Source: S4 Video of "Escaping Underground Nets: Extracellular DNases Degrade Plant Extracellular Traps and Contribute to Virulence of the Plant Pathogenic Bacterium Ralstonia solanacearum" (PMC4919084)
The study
The authors mix the soil-borne wilt bacterium Ralstonia solanacearum with border cells, the loosely attached cells that cover root tips, collected from pea seedlings. They study the DNA-containing material around border cells and the role of two predicted secreted bacterial nucleases, NucA and NucB, using deletion mutants and purified enzymes.

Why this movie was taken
It is one of a set of films of bacteria with pea border cells (wild type, double mutant, double mutant plus enzyme). Here 10^7 cells of the ΔnucA/B double mutant were kept with about 10,000 border cells from 2-day-old seedlings for 24 h at room temperature; purified NucA (10 μg/ml) was then added for one more hour before filming. Single-panel light microscopy, 400X; no fluorescent marker or stain is mentioned for this film. No labels, clock or scale bar are seen in the two frames supplied; frame interval and real duration are not stated.

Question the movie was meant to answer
How do the mutant bacteria around the border cells behave after NucA treatment, and do they move or stay in place?

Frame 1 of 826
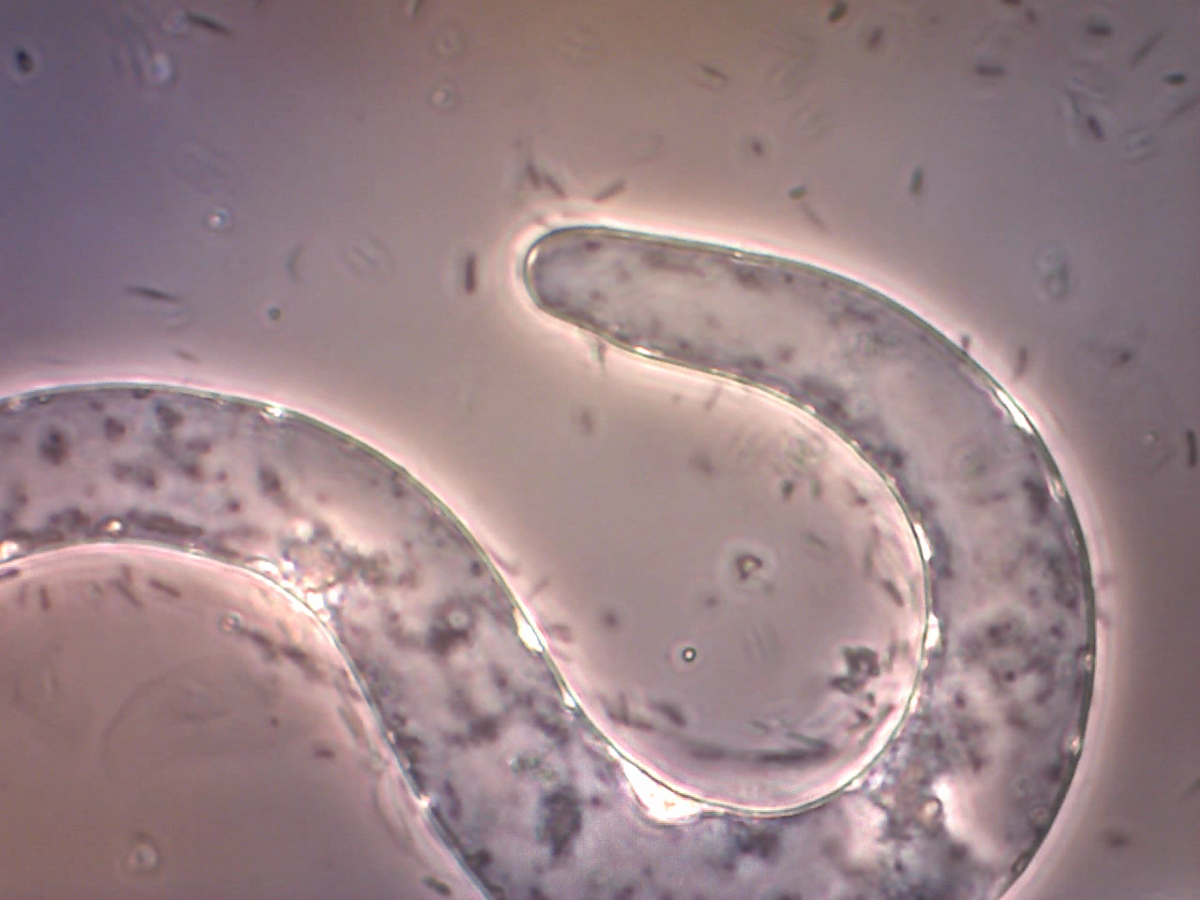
A pea border cell, detached from the root cap and strongly bent, is surrounded by rod-shaped *Ralstonia* after 24 h together and one hour with purified NucA. Its smooth wall encloses granular cytoplasm, with dark bodies that are probably plastids and other organelles and paler, vacuole-like regions. Bright pockets just inside the wall may be places where the protoplast has pulled away, but one frame cannot tell whether the cell is alive.

In other work, border cells release a slime of polysaccharide, protein and extracellular DNA that can hold microbes, much as neutrophil traps do. Secreted bacterial nucleases would cut the DNA strands and free the bacteria. This mutant lacks NucA and NucB, so the added enzyme tests whether restoring one nuclease activity from outside is enough to let the cells move.

Now many rods lie separately in the open medium, while others sit along the wall and in the inner bend, where a dark band and a small clump suggest some are still held or merely crowded. Faint, doubled rods away from the wall hint at swimming, though defocus could look similar. The DNA itself is unstained and invisible, so its loss must be inferred from bacterial movement in later frames.

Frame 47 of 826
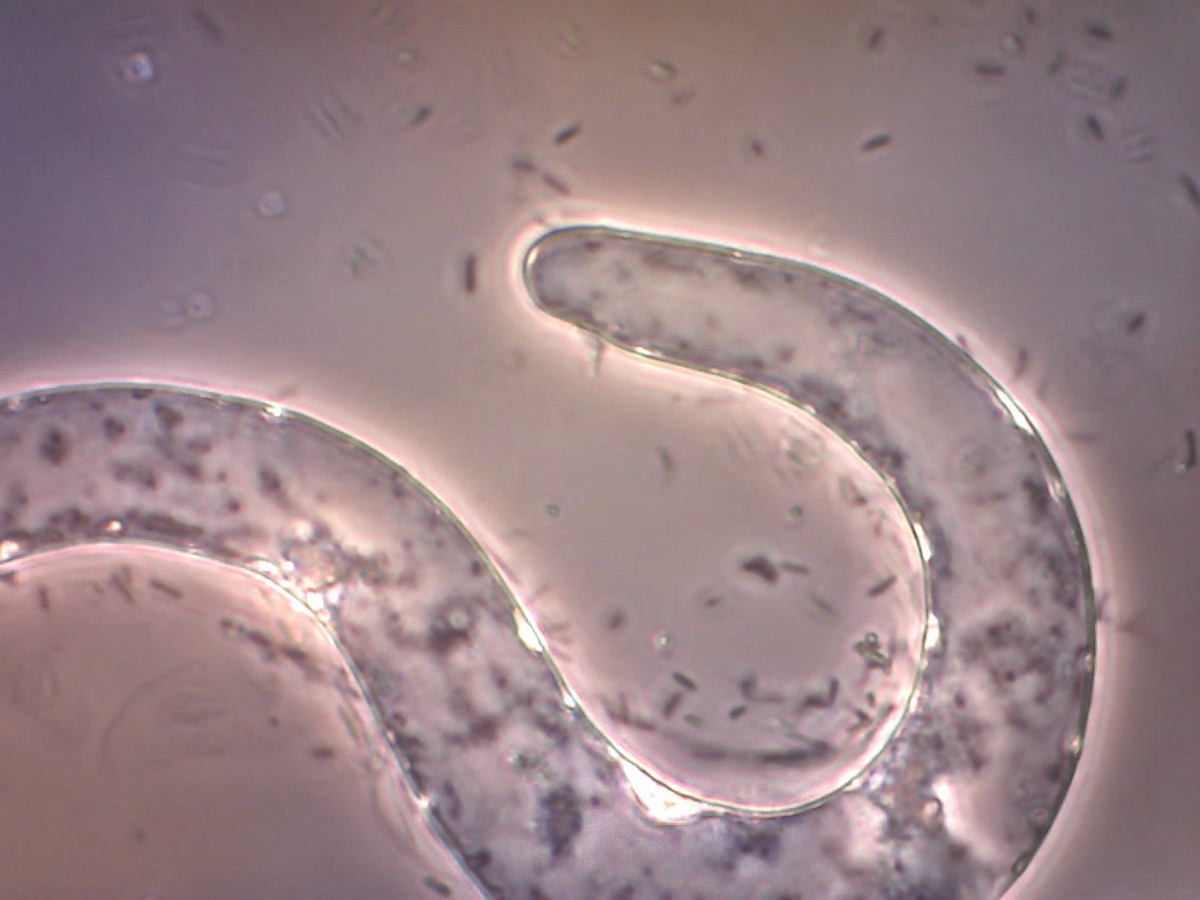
Two bacterial populations now separate: many *Ralstonia* travel freely through the medium, while others stay held. Rods in open fluid and inside the bend turn up in new places and orientations from moment to moment, with no shared direction, which fits flagellar swimming better than flow, although some of the smaller shifts could be Brownian motion.

In the inner bend, the clump stretches out an arm within the first few frames, and the outer part comes away as a small ring-like piece. It then stays only one or two cell lengths from the rest, turning on the spot, and later opens into a bent chain while several separate rods appear beside the dark band. The piece clearly parted from the visible clump, but its failure to travel suggests that an unseen strand still holds it; the separate rods may be loosened members or arriving swimmers. By contrast, a rod beside the cell tip, one projecting from the wall beneath it, several along the outer side of the bend and some in open medium hold their positions, through residual matrix, adhesion to wall or glass, or lack of motility.

NucA may thus have left much of the mutant population free, but no untreated cells are shown here for comparison. The border cell's organelles barely move, so no cytoplasmic streaming is evident.

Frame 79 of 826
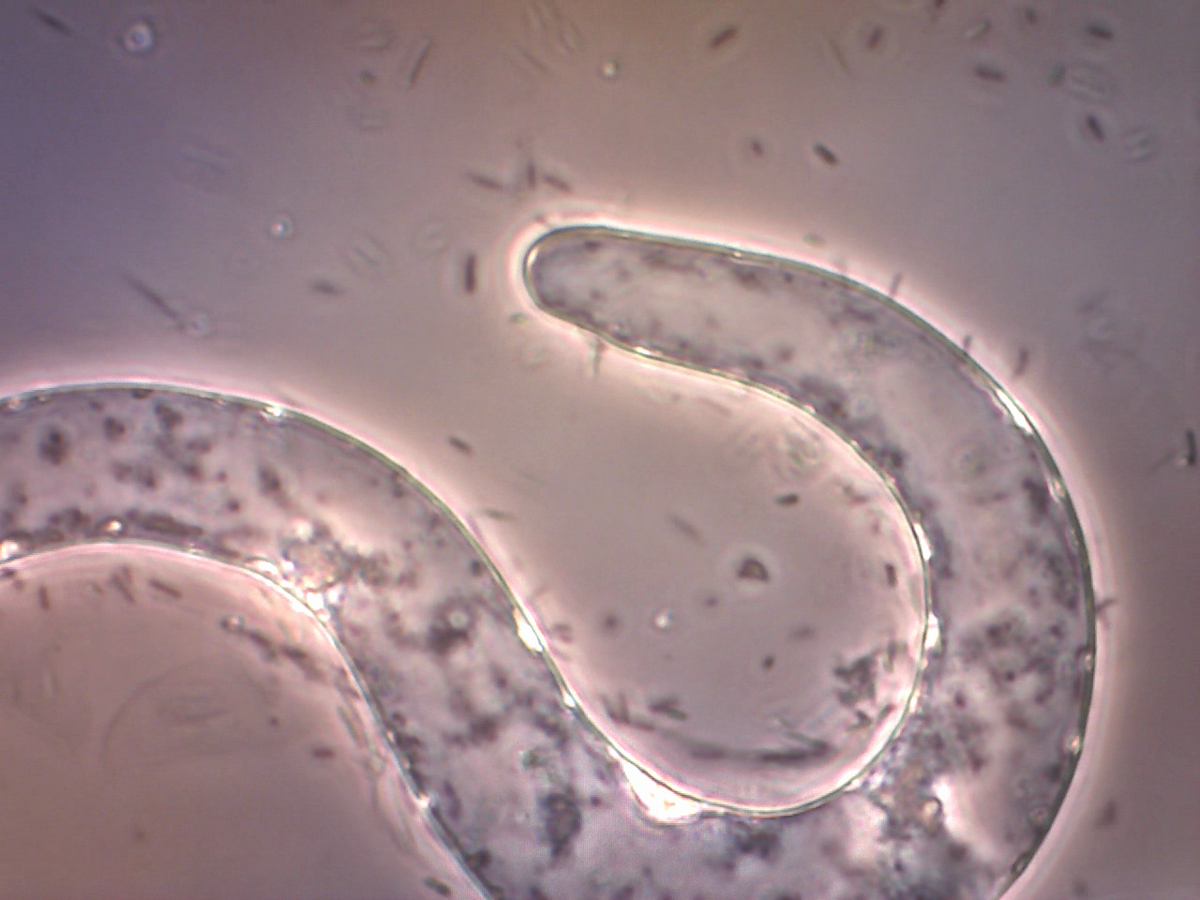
The piece that had come off the clump joins it again, so parting here is not the same as escape. The bent chain closes the gap, touches the clump, and the joined mass opens briefly into an arc before gathering in the same corner. Its members are probably linked by flexible residual matrix or to each other and pushed about by their own flagella, though passing swimmers could add to the changing shape.

The free *Ralstonia* keep swimming: rods in the bend and outside the cell swap positions between views in many directions, yet neighbouring bacteria stay put, which again argues against bulk flow. Most of the separate rods that had appeared above the dark band are gone while the clump persists, so transient swimmers now explain them better than loosening.

The rod projecting from the wall near the tip still holds, perhaps by one pole. NucA treatment therefore coexists with both free and retained cells; retention by undigested DNA, other slime polymers or direct adhesion cannot be distinguished here.

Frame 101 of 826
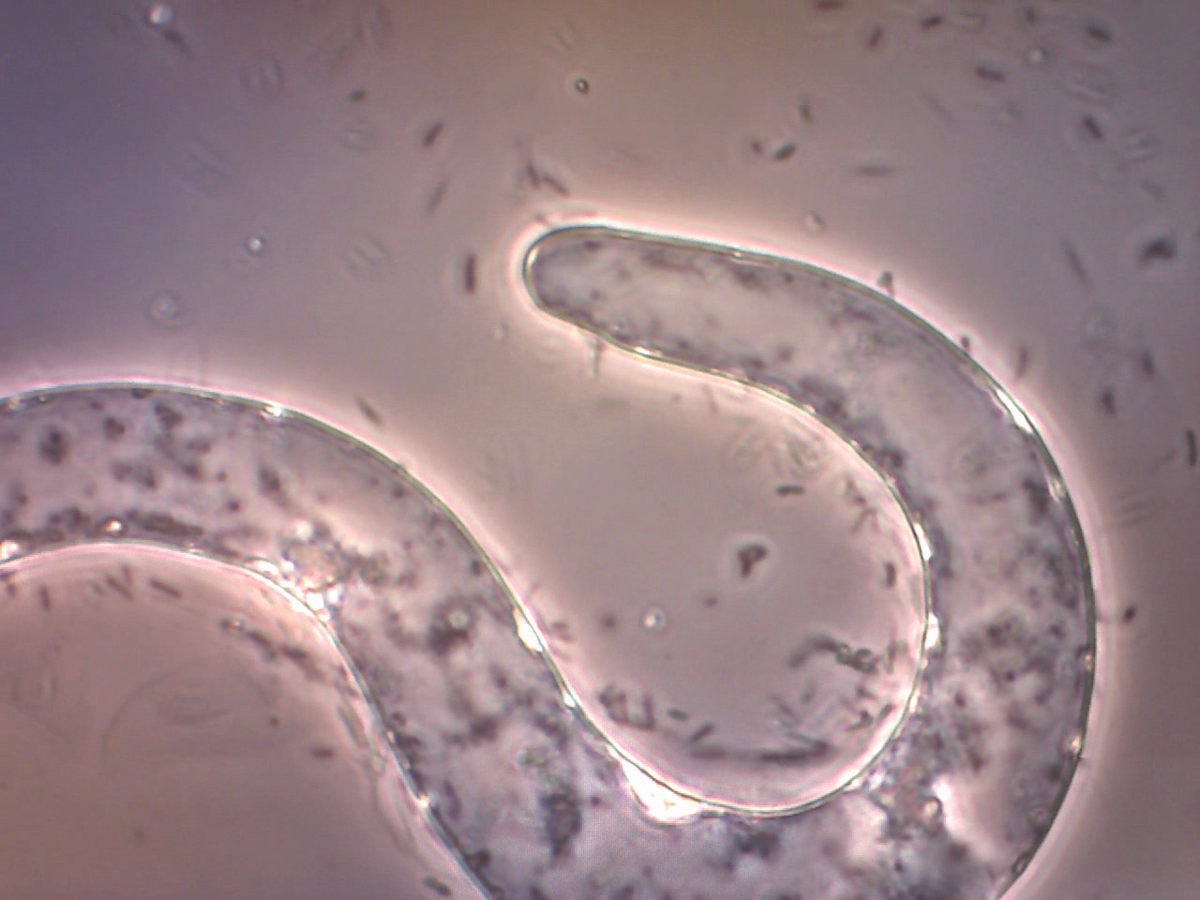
The retained *Ralstonia* now show how flexible their hold is. The clump in the inner bend opens, gathers again, and then stretches into a bent strand several cell lengths into the fluid while its other end stays near the wall. Cells in it are probably still linked by pliable matrix or to one another, and pulled out by flagella or jostled by swimmers. A strand like this could be an early stage of release, but the clump has recoiled before and nothing is seen to detach.

Elsewhere in the bend, one rod turns through various angles while barely leaving its place, as a cell tethered at one point might, although Brownian rotation could also do this. Several swimmers cross the bend during the interval, and fewer are in view at the end. The dark band and the rod beneath the border cell's tip remain, so one hour of NucA still leaves mobile and held cells side by side.

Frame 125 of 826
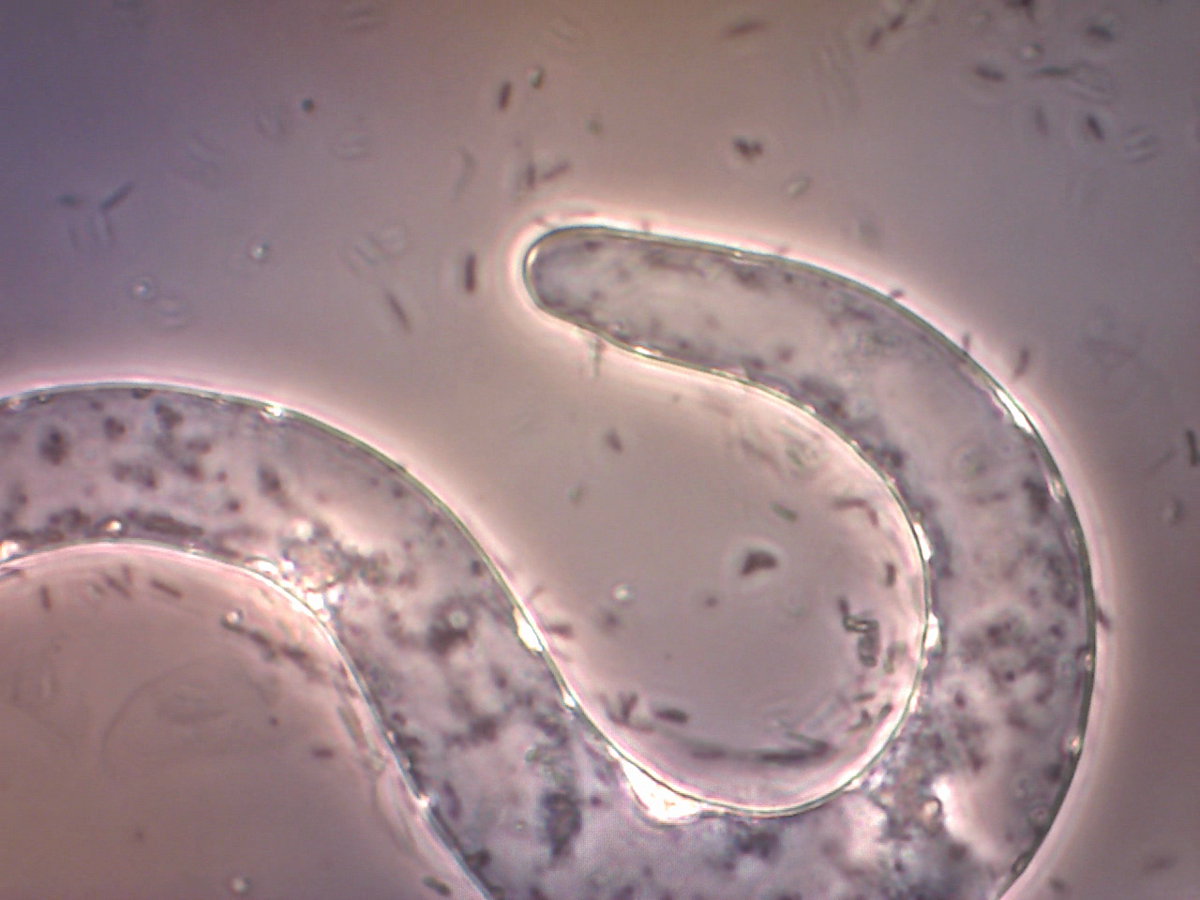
The held *Ralstonia* in the inner bend part and reunite once more. The outer part of the strand, two or three joined rods, lies apart from the clump in the next view, drifts along the wall above it as a unit over several views, then comes back against the clump's top. The clump lengthens briefly again and ends as a compact zigzag of rods close to where it began. The piece can be followed throughout, though the moment of parting falls between two views. Its return fits a long, slack link through residual matrix better than lasting release, although a free group meeting the clump again cannot be excluded.

Outside the bend, a small group of bacteria moves together toward the outer wall over a few views, then fades from focus. It may be a loose cluster driven by its members' flagella, so joined cells are not always anchored. A rod at the outer wall swings through several angles yet stays close, as a cell tethered near one pole might.

Single rods still come and go, while the dark band and the rod beneath the tip persist, so NucA-treated cells remain a mixed population.

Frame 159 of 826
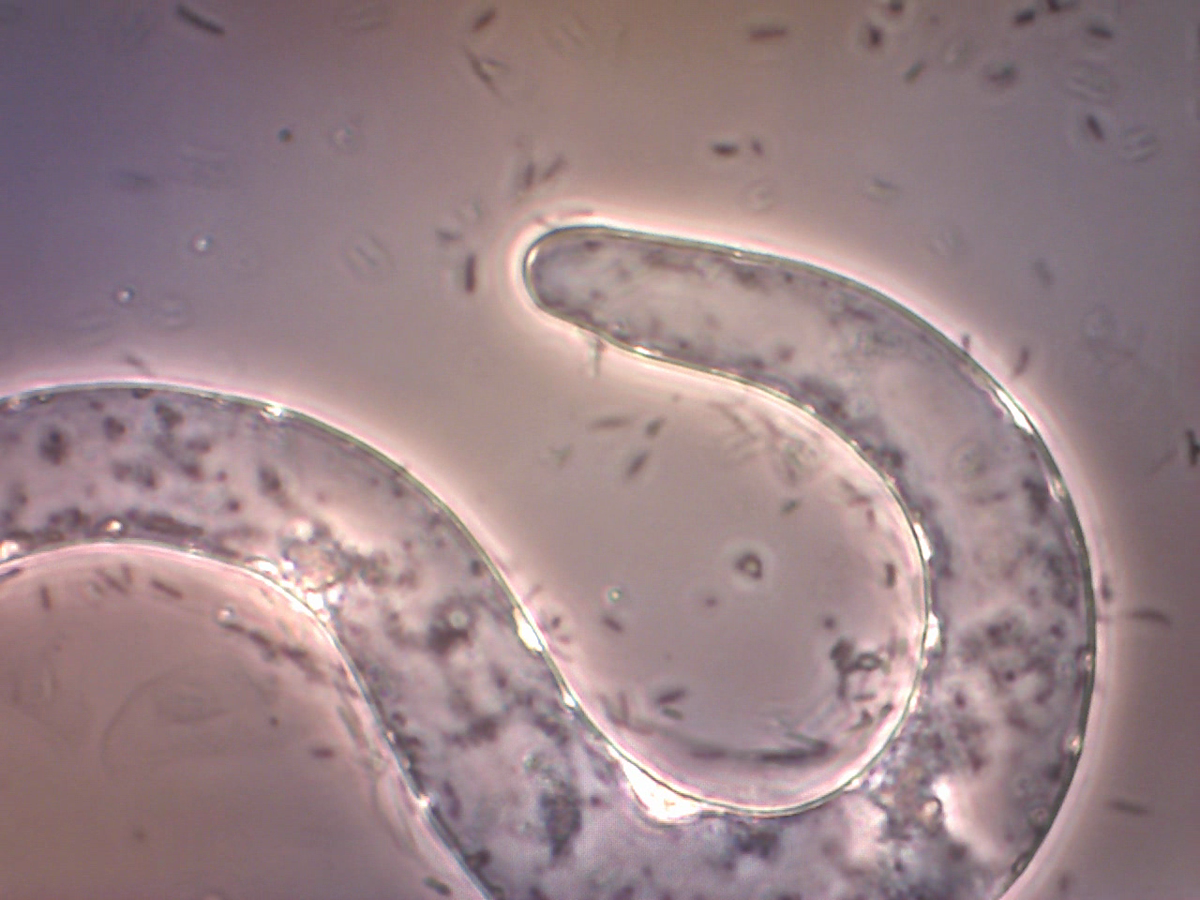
The retained *Ralstonia* keep reshaping their clump without leaving it, while free cells swim into the bend from the open medium. The zigzag bunches up beside the wall, briefly pushes a rod-like arm toward the middle of the bend, then gathers into a looser knot with a ring-like end. This fits cells joined by pliable links and turned by their own flagella, though passing swimmers could add to it, and no cell is clearly seen to break free.

Near the mouth of the bend, elongated streaks appear and vanish within one view, probably fast swimmers blurred by motion. Later several separate rods gather beneath the upper arm of the border cell, at different angles; they are probably arrivals, since the clump shows no matching loss. A compact body in the middle of the bend changes outline but hardly travels, so flow is unlikely to have carried them. Whether it is a few joined bacteria or root debris is unclear.

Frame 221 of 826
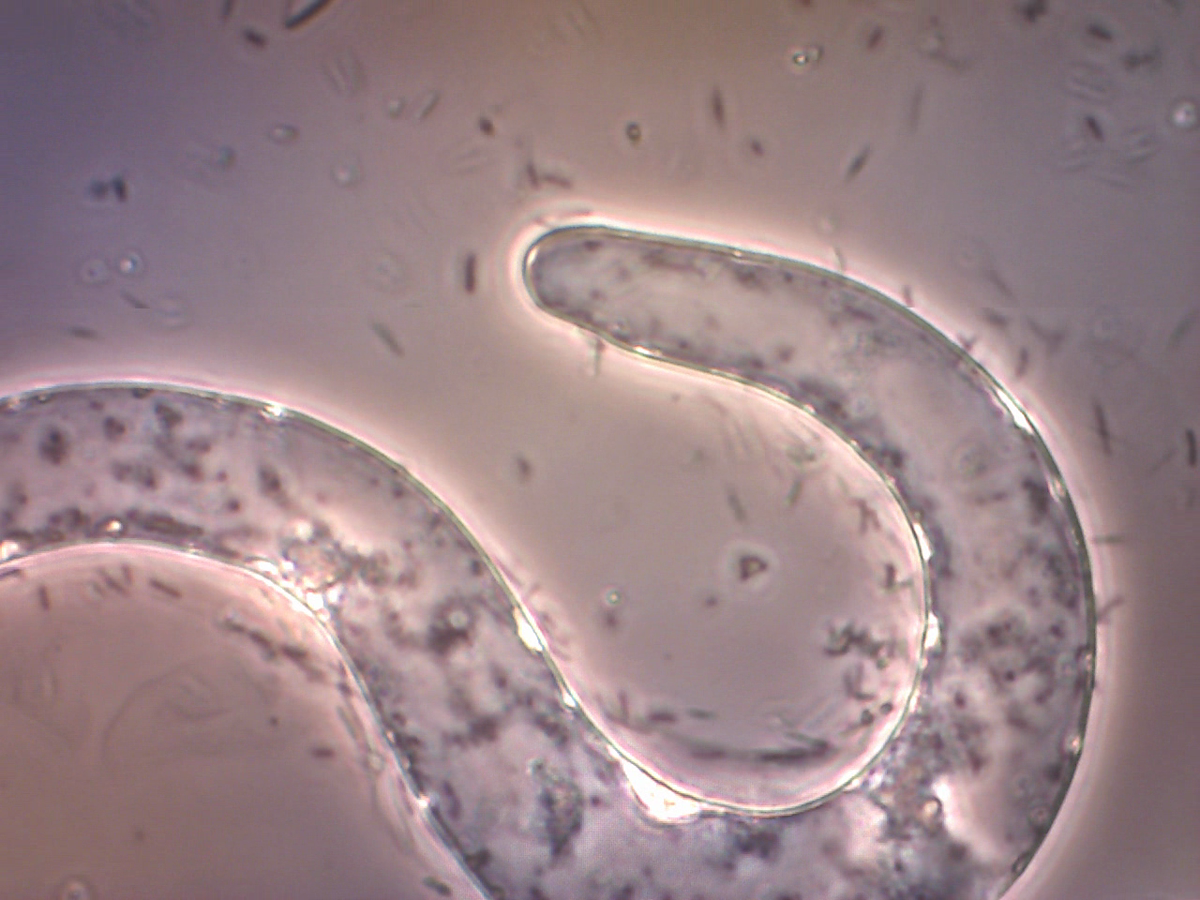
The free *Ralstonia* keep passing through the bend, while the anchored ones stay and perhaps gain a neighbour. The rods that had gathered beneath the border cell's upper arm scatter almost at once, supporting the view that they were swimmers. Thin streaks later cross the bend, probably fast swimmers blurred within an exposure.

The clump stretches obliquely from the wall, bunches up, extends an arm again and ends open and branched, still at the same site. Such repeated recoil points to flexible links that outlast this stretch of NucA exposure, though whether these contain DNA remains unknown. Farther along the same wall, rods form a crossed figure that persists over several views, so a swimmer may have lodged beside a held cell, or held cells may simply have reoriented.

Rods below the opposite arm and beside the tip barely move. The compact central body only changes outline, probably by wobbling through focus, so bulk flow still looks negligible.

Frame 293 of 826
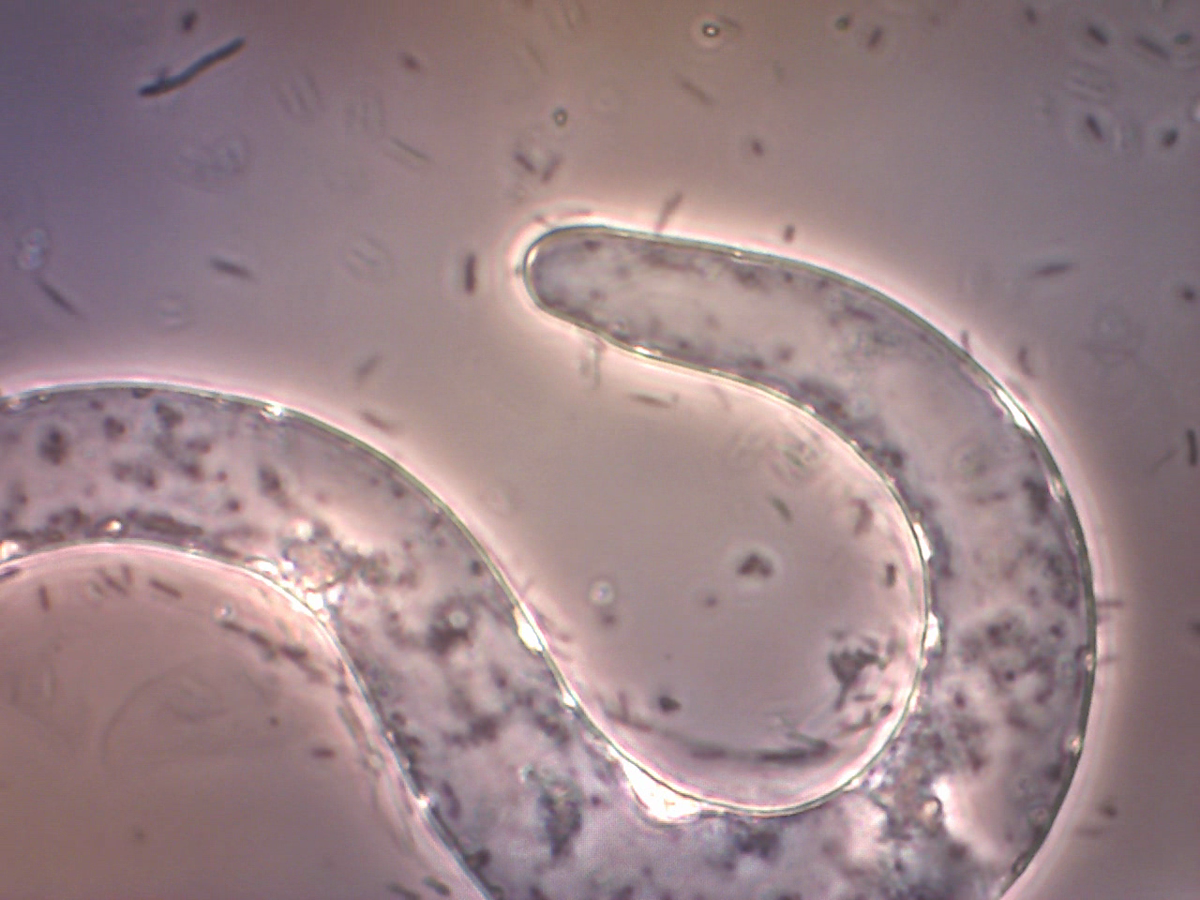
The free fluid carries a slow current here, alongside the faster, scattered swimming of single *Ralstonia*. A filament about four rods long, either a chain of undivided cells or one elongated cell, enters beyond the border cell's tip and slides steadily away from the bend in near-equal steps. At least two small round particles in the open medium seem to move the same way. This qualifies the earlier notes that ruled out bulk flow: slow shared drift here is probably passive, while abrupt moves in mixed directions remain swimming.

Several rods in that medium, and the one beside the tip, keep their places, so they are probably stuck to glass, wall or residual matrix.

In the bend the clump extends an arm, then gathers into a compact knot at the same site, keeping its elastic hold. The crossed rods on the wall above it stay together and forked to the end, one of them turning end-on for a while, so at least two cells appear to be held there and free to pivot. Retention persists after NucA, but only for part of the population.

